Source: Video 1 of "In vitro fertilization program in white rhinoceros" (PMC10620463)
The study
The authors collect immature oocytes from the ovaries of anaesthetised southern and northern white rhinoceros females, mature them in the laboratory, inject each mature oocyte with a single sperm, culture it, and examine which donor and procedural factors affect the outcome.

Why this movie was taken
It is the southern white rhinoceros example of development in culture; a companion video shows the northern subspecies. A single injected oocyte is filmed in a time-lapse incubator (GERI). The images are greyscale, with no fluorescent marker described. Culture was at 37.5°C, 5% CO2 and 5% O2; half the medium was changed on day 4 after injection and then every 48 h. Images were taken every 5 min on 11 focal planes; the movie shows one view at a time. The file has 2368 frames. No clock or scale bar is visible in the first and last frames, and the time of the first frame after injection is not given. The caption does not identify the donor or sperm.

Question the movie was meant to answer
How does a sperm-injected southern white rhinoceros oocyte change in appearance, and how far does it develop, during culture?

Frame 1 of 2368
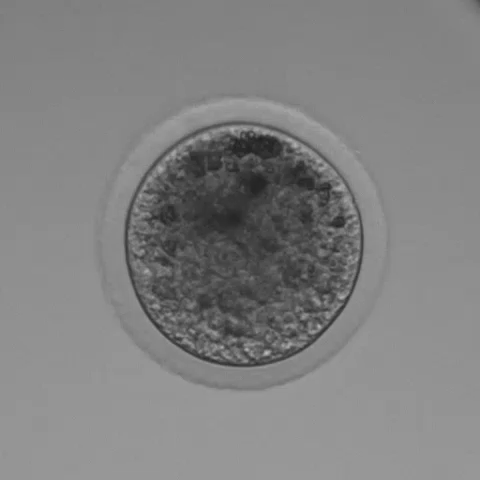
This is a southern white rhinoceros oocyte, matured in the laboratory and injected with one sperm, so the sperm bypassed the zona pellucida, the thick glycoprotein shell around the cell. In mammals generally, factors from the sperm, chiefly PLCζ, set off calcium oscillations that release the egg from metaphase II arrest. The egg then expels a second polar body, and maternal and paternal pronuclei form and come together before the first cleavage. Stored maternal RNA, proteins and mitochondria power the early divisions until the embryo's own genome takes over, and success leads through a morula to a blastocyst. The movie tests how far along this path the cell gets.

At present it is a single, undivided cell. Its round, smooth membrane lies almost against the intact zona, leaving hardly any perivitelline space, and no polar body can be made out in this focal plane. The cytoplasm is coarse and unevenly dark, with the densest material toward one side and a paler, granular periphery. As in horse oocytes, this is probably clustered lipid droplets and organelles, which would also hide pronuclei. The intact outline suggests the cell survived injection, but nothing here yet shows whether it has been activated or fertilised.

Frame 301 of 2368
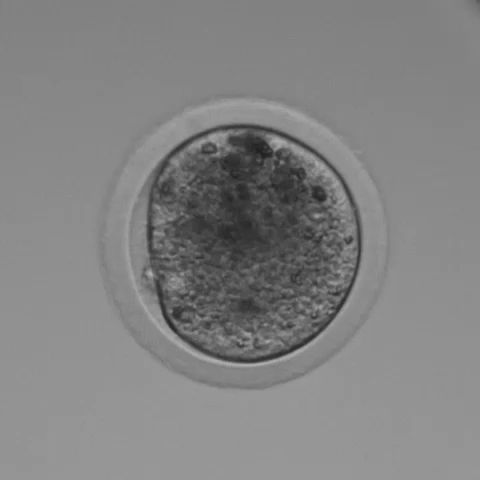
The egg is pulling away from its zona on one flank and opening a perivitelline space, a change consistent with activation but not proof of it. The flank flattens early and the gap widens, then holds nearly steady, while the zona keeps its size and the opposite side stays close against it. In other mammals, activated eggs lose some volume and reshape their actin cortex, and cortical granule release alters the space and the zona. Fluid loss or a stress response could look similar.

A small granular body now shows in the gap beside the flattened membrane, with a fainter bump there earlier. It is possibly a polar body, first or second, but could be a membrane fragment.

Meanwhile, the organelles drew inward, leaving a paler cortical rim, then spread partly outward again. In human zygotes, microtubules produce a similar halo around the pronuclear stage; here a focus shift may contribute. No pronuclei are visible and no cleavage has begun.

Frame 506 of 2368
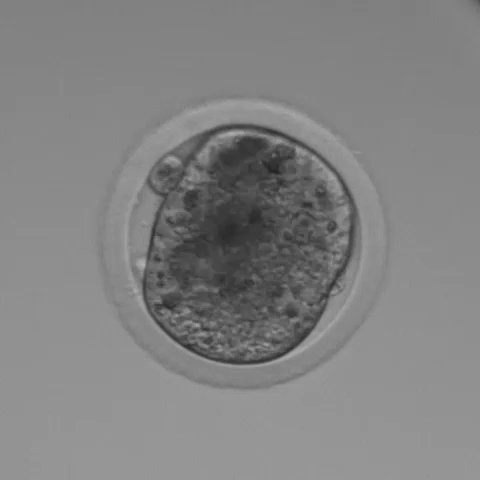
The cell has gone through a burst of cortical remodelling that looks like an attempt at first cleavage, although one plane cannot show whether it has divided. Early in the interval the egg fills the gap on its flattened flank, its organelles draw in from a clear rim, and indentations form on roughly opposite sides, one cutting in as a sharp cleft. The membrane there then ruffles and blebs before smoothing again. In dividing zygotes, an actomyosin ring under spindle control pulls in such furrows, often with ruffling. Disordered contraction in an activated or failing egg could look similar.

As it settles, a rounded, granular body lies in the perivitelline space beside one former indentation, and a tiny vesicle lies near the other. Emerging from the ruffled membrane, the larger body is probably a cytoplasmic fragment; a displaced polar body is possible. The main mass is now narrower, with no continuous boundary across it, so cytokinesis may have failed or regressed, or blastomeres may overlap in depth. No nuclei are visible.

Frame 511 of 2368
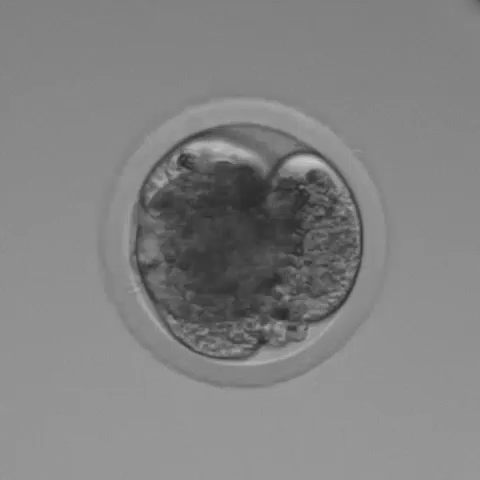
The embryo is now furrowing deeply, which makes true cleavage more likely than the failed attempt I considered earlier, though fragmentation of an activated egg could still look like this. The cortex first sinks and roughens next to a newly opened perivitelline space. It then smooths into two rounded lobes with a sharp cleft between them. On roughly the opposite side, a second notch holds a cluster of granular blebs, and a shallower indentation marks a third flank. This suggests more than two lobes, but no complete boundary can be followed through the dark interior.

The organelles pack centrally and leave a clear cortex beside the cleft. In other mammalian zygotes, astral microtubules and actomyosin rearrange the cytoplasm in this way during cytokinesis. Several furrows could mean a multipolar division, or a second cleavage of blastomeres that had overlapped in depth.

The granular body is no longer visible where a lobe now fills its gap; it may be covered, displaced or reabsorbed. No nuclei can be seen.

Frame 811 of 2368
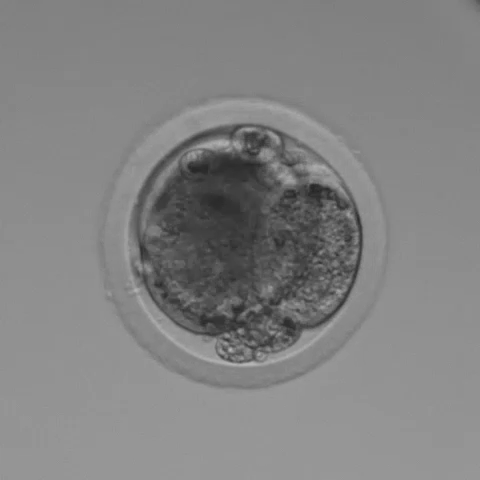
The embryo now looks truly divided, with substantial fragmentation, and has settled into a quieter period. Soon after the deep furrowing, the lobes round into at least two large cells, one darker and one paler and coarsely granular. The dark part is probably two cells lying over each other: a curved edge crosses its upper end from early on, and a second smooth contour shows outside the first on its free flank. That would make three blastomeres. A boundary between the dark and pale cells also becomes traceable partway through, making the failed cytokinesis I raised earlier less likely. In horses, first divisions that yield three or more cells are common even among embryos that become blastocysts [PMC13244186].

Two small rounded bodies, each with a clear rim and dark core, appear early over the darker cell and persist, while the granular blebs at the opposite notch enlarge into a cluster. They are probably cytoplasmic fragments pinched off by unstable cortical contraction, though some could be small blastomeres or a polar body.

From about midway, the paler cell's dark granules gather beneath a clear cap, and late on pale, bulging membrane appears near the cleft. This renewed cortical activity may precede another division, or simply be blebbing. No nuclei are identifiable, so chromosome segregation remains unproven.

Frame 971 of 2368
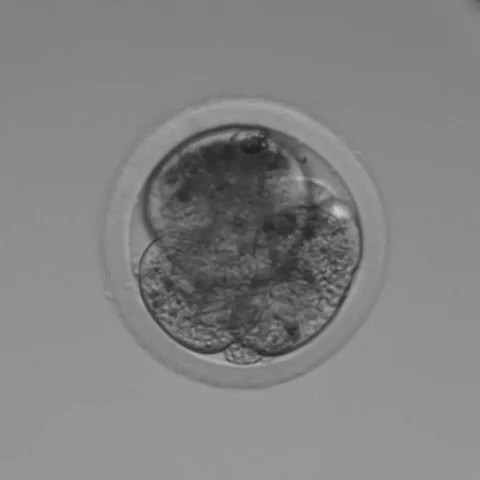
The embryo's blastomeres are rounding up and moving apart, so that at least three large cells can now be told from each other. The former dark cell's flank first angles inward, then a notch deepens between an upper cell and a lower one. Meanwhile, the paler cell bulges toward the fragment cluster, and a sharp cleft forms between the two lower cells.

The separation is more likely to be overlapping cells sliding apart than a new cytokinesis of the dark cell, because the edge of one cell over the other could already be traced across the dark mass before the notch formed. Outlines still cross in depth, so the count is a minimum. Rounding would follow from rising cortical actomyosin tension. The upper cell gains a clear rim as its organelles draw inward, and the paler cell's granular cap breaks into clumps, so the cytoplasm is being redistributed too.

One small body is lost from view and the cluster shows less, probably covered by the moving cells, although reabsorption is possible. No nuclei are visible, and nothing indicates compaction.

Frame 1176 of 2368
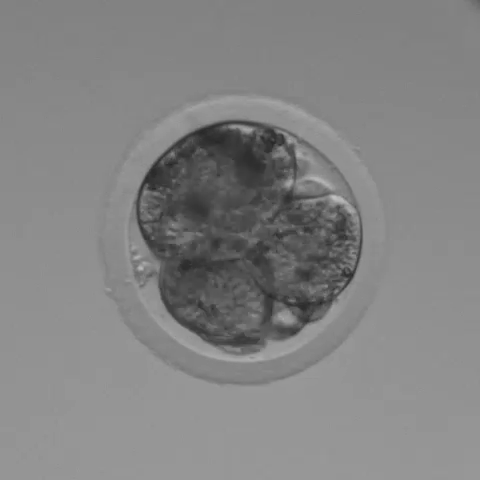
The embryo's lower half goes through another burst of rounding, loss of outline and renewed partition, while the large upper blastomere remains apparently undivided. Early on, the right-hand cell pulls itself into a narrow, fully outlined oval with its dark granules clumped at one end, and a clear gap opens between it and the lower cells. At that point at least three large cells and a smaller lower-right one can be told apart. The right-hand cell then spreads again, its edge roughens, and the clefts between the lower masses disappear as they flatten against the zona. Furrows later return and sharpen into boundaries around at least three large cells.

Rounding followed by a ruffled, spread phase resembles entry into and exit from an attempted division. The vanished clefts could mean that separate cells flattened together or moved in depth, or that furrows regressed and later ones succeeded; this weakens the earlier cleft as proof of division.

The right-hand cell also briefly carries a smaller lower lobe, and smaller bodies now lie between it and the lower cell. They could be small daughter blastomeres or fragments. The unequal sizes and timing suggest asynchronous or uneven cleavage, which in other mammals can accompany spindle errors. Granular fragments collect in the perivitelline space beside the upper cell, and wider gaps open as the cells round up. The distinct outlines argue against compaction, and no nuclei are identifiable.

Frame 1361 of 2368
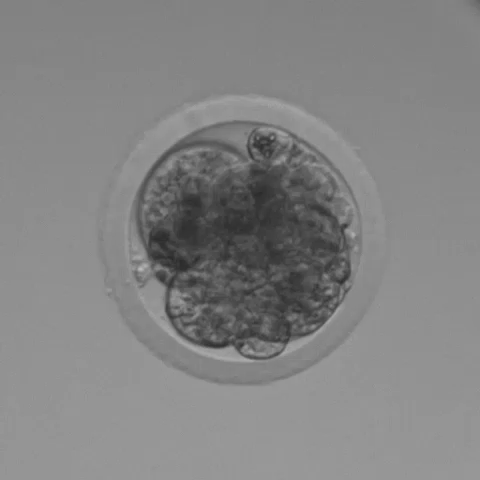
The embryo is being divided into more, smaller units, with the right-hand blastomere dividing well before the large upper one changes at the end. The small lower body rounds up into a distinct cell or large fragment. The right-hand cell's smooth flank folds and blebs, then re-rounds into one large cell with a sharp, smooth outline; within a single further image, smaller lobes stand in its place. Ruffling, rounding and abrupt replacement by smaller units fit a contractile cleavage with fragmentation, though lobes without nuclei would be fragments.

Earlier, the upper cell recoils in one step from part of the zona and exposes a clear-rimmed body around the dark granule clump at its edge, then spreads back. That body is probably one of the two seen here since soon after the first deep furrowing, because the clump has stayed at this site throughout; a fresh budding from the upper cell is less likely.

Late and quickly, the upper cell draws away from the zona again, and smaller rounded outlines and a dark lobe appear in its place, suggesting a delayed division. Meanwhile, the lower cells flatten together and their clefts fade. This could be early adhesion, but overlap could look the same, and the lobed outline argues against full compaction. No nuclei can be identified.

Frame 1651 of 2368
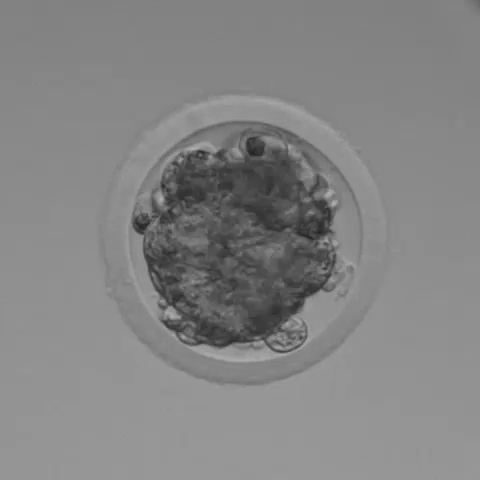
The embryo has passed from further subdivision into what looks like compaction, at least partial. The large upper blastomere gives way to smaller lobes, supporting its delayed division, and scalloped lobes soon ring the whole mass. The lower clefts then fade first. One round, pale cell at the upper-left stays distinct longer before breaking into smaller lobes, and the bulging right-hand lobes draw in only near the end.

The main mass now has a smoother lower contour, few traceable cell boundaries and a wider perivitelline space. In other mammals, E-cadherin adhesion and cortical actomyosin pull blastomeres together this way, forming a morula. Shrinkage of a failing embryo could look similar, and the ragged upper and right edges keep that possible.

Several small bodies remain outside the mass, probably excluded fragments or cells. In the one at the top, the granule clump condenses into a compact dark core within a clear vesicle, suggesting degeneration. No blastocoel or nuclei are identifiable.

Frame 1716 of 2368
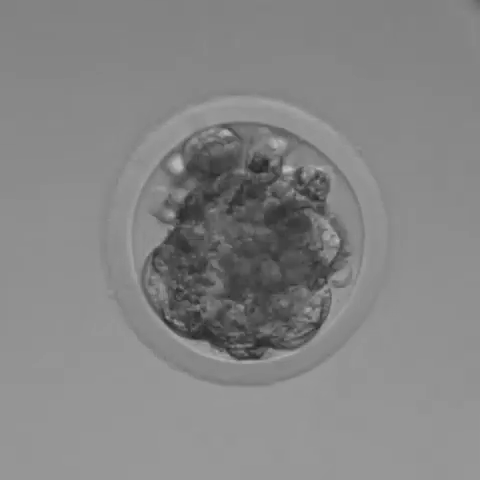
The embryo first tightens further, strengthening the case for compaction, then partly loosens. Granular lobes still bulge on the upper-left and right early on, but these flatten into the mass, which becomes a smoother, tapered body ringed by small excluded cells or fragments. As adhesion and cortical tension draw competent cells together, poorly adherent bodies would be left outside. The vesicle with the dark core stays excluded at the top.

The flanks then widen gradually. Near the end, more abruptly, broad lobes with smooth, clear rims press toward the zona, separated by renewed notches. Pale, less granular outer cells could be flattening into an early trophectoderm, which in other mammals pumps ions and draws in water to form a blastocoel. Decompaction around mitoses, or failing adhesion, fits equally well, and no cavity is visible.

The round cell now distinct at the upper-left was probably the blurred crescent seen there earlier. The egg and its zona are also displaced together for one image just before the lobes appear, so movement of the dish or refocusing may exaggerate how sudden the loosening was. No nuclei are identifiable.

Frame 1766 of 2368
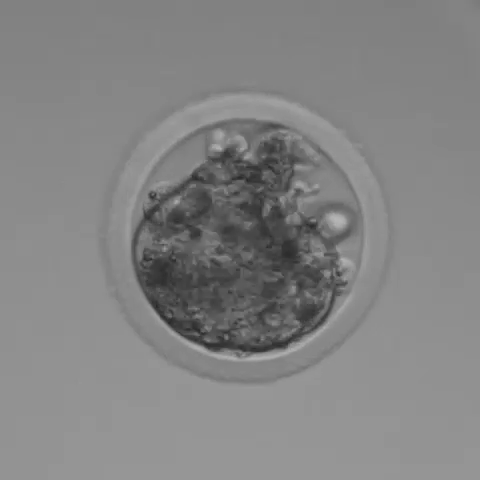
The embryo has sealed its lobed surface into a continuous outer layer, so the renewed notches I described last time look transient and general loss of adhesion less likely. The lower clefts vanish first, early and quickly. The flanks then widen more gradually until one smooth, thin-edged contour lies close to the zona around the lower and left sides. A lobe bulges at the lower right late on, then is largely smoothed back in.

Outer cells are probably spreading and joining into an early trophectoderm; in other mammals, tight junctions seal this layer before ion pumping draws in water. The broader outline could reflect such swelling, but flattening or a change in depth could also produce it. The interior stays dark and granular, with no definite blastocoel, inner cell mass or nuclei.

Excluded cells and fragments remain crowded at the top and right, where the edge is still ragged. The distinct upper-left round cell can no longer be followed and may have joined the mass or been covered. A bright, round vesicle appears on the right, possibly a swelling fragment.

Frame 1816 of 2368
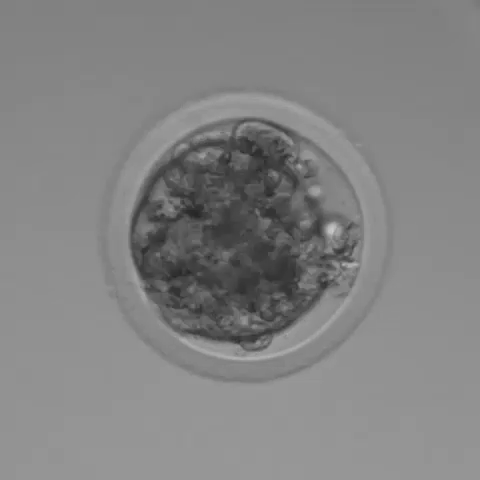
The embryo is rounding into a more coherent ball as its smooth outer layer extends across the formerly ragged upper flank. The upper-left edge fills out early and becomes continuous, while the right shoulder smooths more slowly and stays uneven. Outer cells are probably spreading and sealing to each other, as in an early trophectoderm. Yet a gap reopens against the zona on the lower right, so overall volume need not have grown, which weakens the swelling I suggested last time. Paler, rounded, cell-like outlines appear beneath the upper-left surface late on, around a darker core, but no cavity, inner cell mass or nuclei are definite.

The ragged material at the top resolves into one clear-rimmed lobe with a dark granule, probably the excluded degenerating vesicle. Granular fragments crowd the right flank, and a small bleb protrudes below.

Small bodies on the left slide downward as the top lobe drifts left, so the embryo may be turning within the zona; this could expose new surfaces and exaggerate the remodelling.

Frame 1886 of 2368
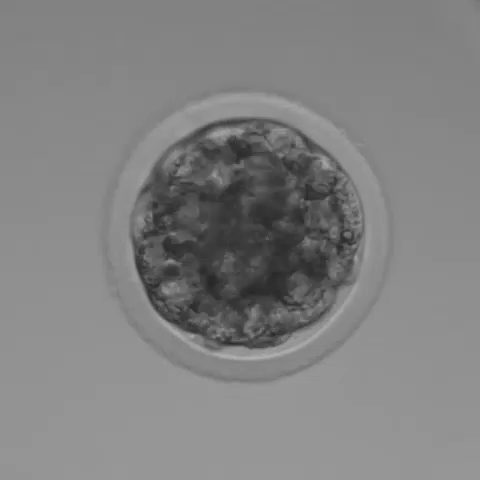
The embryo now fills almost the whole space inside its zona, reviving the swelling I had doubted and fitting an early blastocyst starting to expand. The outer layer first draws in at the upper-left and reopens a gap there. The right flank then pushes outward fairly quickly, and the upper-left refills until one rounded contour lies against most of the zona. The zona has not visibly thinned, so the embryo is taking up free space rather than stretching its shell. In other mammals, trophectoderm Na⁺/K⁺-ATPase draws in water behind tight junctions. Fluid could be collecting in small pockets among the pale patches around the dark core, but no single cavity, inner cell mass or nuclei are identifiable.

The granular lobe at the top appears to spread down the right flank as a thin-edged sheet, making it more likely a living outer cell than the degenerating vesicle I proposed. The bright vesicle and right-hand fragments disappear, probably covered or pressed flat, though incorporation is possible.

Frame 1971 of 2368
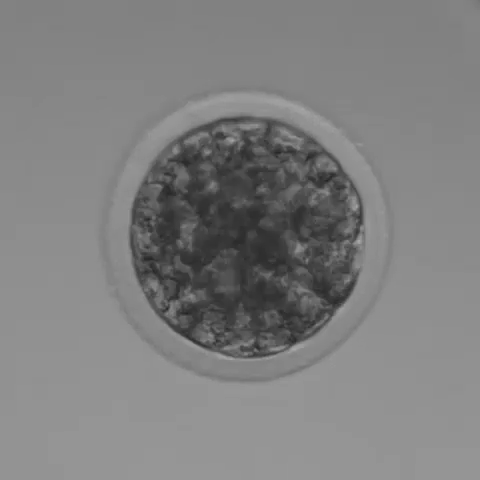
The embryo is now pulsing, shrinking from its zona and refilling it three times, which strengthens the case for a sealed outer layer holding fluid. The lower and right flanks withdraw first and refill only partly. The second contraction is the deepest, opening gaps above, below and on the right, and the third, about 5% in diameter, comes within a single image. Refilling is slower, taking about four images after each of the last two contractions, and it ends with the embryo pressed against nearly the whole zona and about 5% wider than at the start. In other mammals, early blastocysts collapse when actomyosin contraction or cell division lets fluid leak through junctions, then re-expand as ion pumping draws water back; in horses, visible pulsing with a clear trophectoderm layer is used to recognise the blastocyst stage [PMC13244186]. Withdrawal on several sides makes simple turning unlikely, though contraction of a cell mass without a cavity remains possible.

Bright vesicles and a dark-rimmed granule reappear in the right-hand gap during each contraction, so the bodies I thought might have been incorporated were probably pressed flat or covered.

Paler, cell-like patches now line much of the rim around a dark core, consistent with trophectoderm. The zona has not clearly thinned, and no single cavity, inner cell mass or nuclei are identifiable.

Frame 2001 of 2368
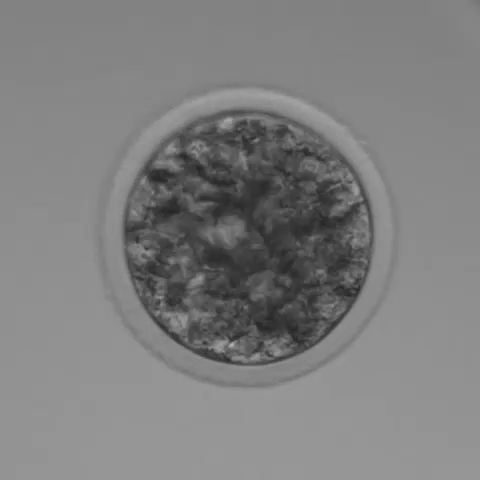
The embryo is now expanding in earnest, pushing its zona outward for the first time, which is strong evidence that a sealed outer epithelium is holding fluid under pressure. It slackens once, briefly and by only about 2% in diameter, then widens steadily until the last narrow gaps on the right and lower right are gone. Its diameter grows by roughly 5%, or about 15–20% in volume if it is spherical. The zona's outer edge widens less and the shell looks slightly thinner, as expected if an elastic coat is being stretched. A focus change alone is unlikely to explain this gradual, all-round growth.

In other mammals, trophectoderm Na⁺/K⁺-ATPase and aquaporins bring in water faster than it leaks out through tight junctions. The dark core also breaks into a mottled pattern, with pale patches appearing over the centre late on. Fluid pockets could be separating the cells, or the outer cells may be thinning over the interior. No single blastocoel, inner cell mass or nuclei can be identified, so this is probably an expanding early blastocyst.

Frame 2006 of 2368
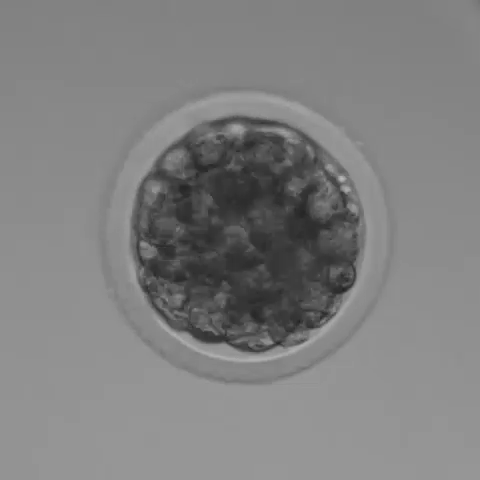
The embryo has abruptly collapsed, losing in a single image step much of the volume it had gained. Its diameter falls by roughly 8–10%, perhaps a quarter of its volume if spherical, and a gap reopens, widest along the lower side. The zona also recoils slightly inward and looks thicker, which supports the earlier view that internal pressure had been stretching an elastic shell.

Such sudden loss fits fluid escaping through the outer layer faster than pumping can replace it. In other mammals, trophectoderm junctions leak when tension rises or cells round up for division, and actomyosin contraction helps expel fluid.

As tension drops, the rim cells bulge into rounded, scalloped outlines, and the bright vesicles and dark-rimmed body reappear on the right, again released from being pressed flat. The interior darkens as the cells crowd together. The zona shows no breach, so this is not hatching. Only re-expansion would show whether the layer can reseal.

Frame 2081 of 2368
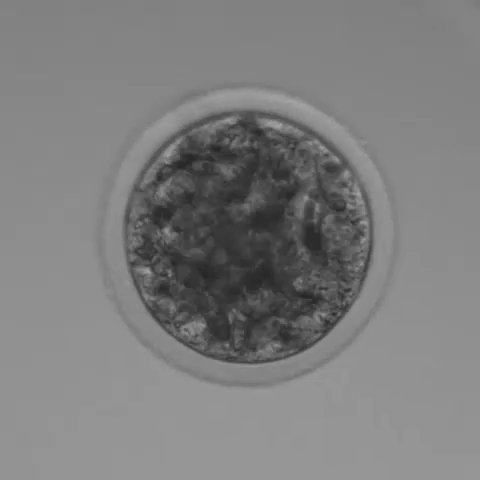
The embryo's outer layer can reseal: the embryo refills, collapses once more, then recovers again, answering the question left by the last collapse. The first refill is gradual, with the lower gap closing and the rim smoothing. A second contraction then reopens a gap, widest at the lower left, and pushes out the dark-rimmed body and clear vesicles at the lower right. During the longer recovery these disappear against the zona, and the embryo ends wider than at its first refill, with the zona slightly stretched and thinner than after the earlier collapse.

Repeated recovery argues for living, ion-pumping trophectoderm whose junctions leak transiently, as in other mammalian blastocysts, rather than lasting damage. As tension returns, scalloped rim cells flatten into a thin, continuous edge.

Late on, an elongated dark strip with pale borders sharpens inside the right flank. It could be a fold or cleft between cells, perhaps beside a small fluid pocket. The interior remains crowded and mottled, so no single blastocoel, inner cell mass or nuclei can be identified.

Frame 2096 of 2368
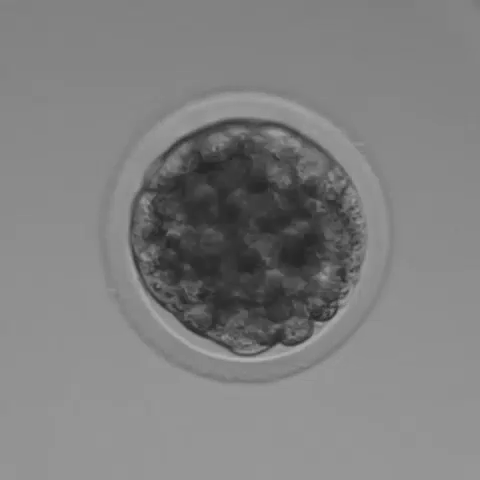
The embryo has collapsed again and is already refilling, so its outer layer still alternates between leaking and resealing. It stays pressed against the zona at first, then quickly pulls away from the lower and lower-left sides and, more narrowly, the upper right. The stretched zona recoils and looks thicker, pointing to a real loss of internal pressure. The lower gap then narrows and the upper-right one largely closes, although the embryo has not regained its earlier size. As in other mammalian blastocysts, contraction or junctional leakage probably expels fluid, and ion pumping then draws water back.

At full contraction, the main mass has a smooth edge on the right, separate from a granular band that stays against the zona. That band is probably excluded cells or fragments, while the rounded lobes at the lower right could be either fragments or slackened outer cells.

The dark strip inside the right flank loses its clear outline before the collapse, so it was probably a transient fold rather than a lasting cavity. No single blastocoel, inner cell mass or hatching is visible.

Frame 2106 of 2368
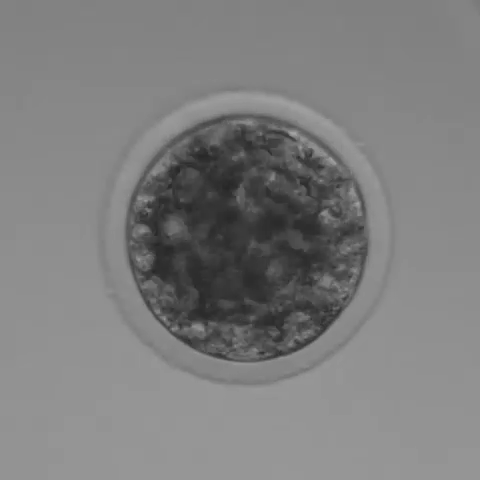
The embryo recovers from this collapse within about two image steps, so its outer layer has resealed quickly again. The lower gap narrows first, while that edge is still scalloped, and then closes as the rim becomes one smooth, round contour against the zona. Fluid pumped in by trophectoderm, as in other mammalian blastocysts, would explain the refilling. Relaxation of contracted outer cells could also contribute to such a fast change. The zona is barely stretched beyond its recoiled state, so the embryo has mostly refilled its shell, with little new expansion.

The lower-right lobes flatten into the continuous edge, favouring slackened outer cells, although fragments pressed flat could look similar. A paler granular band now underlies the lower rim, more distinct from the dark core, probably spread outer cells. Small, rounded, pale bodies stand out inside the left rim, and a dark-ringed granule appears inside the right flank; these may be cells, vesicles or trapped fragments, and a focus shift may help reveal them. No single blastocoel or inner cell mass is identifiable.

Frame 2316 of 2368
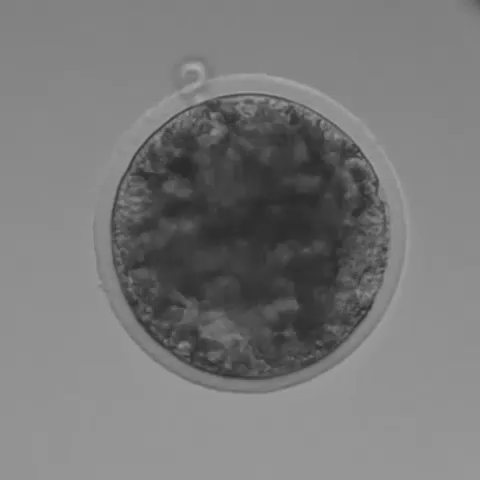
The embryo has pulsed through about ten more leak-and-refill cycles and then entered its strongest expansion so far, stretching its zona markedly. Most contractions take one to three images and cost 4–8% of the diameter; in several, a smooth-edged mass separates from the granular band on the right. For much of this time each refill stalls at nearly the same size. Later peaks then climb, and most of the growth comes in the last two image steps. Overall the diameter rises by roughly 16%, about 55% in volume if spherical. The zona thins by about a quarter within the later focal plane; an earlier change of plane makes it look thinner still. As in other mammalian blastocysts, ion-driven water uptake by sealed trophectoderm is probably now outpacing leakage.

A small, curled body now protrudes outside the zona at the upper left, with pale material along the shell beneath it. A faint patch in the zona had marked this same site for several cycles, so pressure is probably squeezing cytoplasm or a cell process through a fixed weak point. The injection track is a candidate, since piezo injection cuts through the zona in this species [PMC6031672]; attached debris is less likely. The main mass remains enclosed, so this is not yet hatching.

A pale area opens in the lower interior, perhaps fluid or thinned outer cells, but no single blastocoel or inner cell mass is definite.

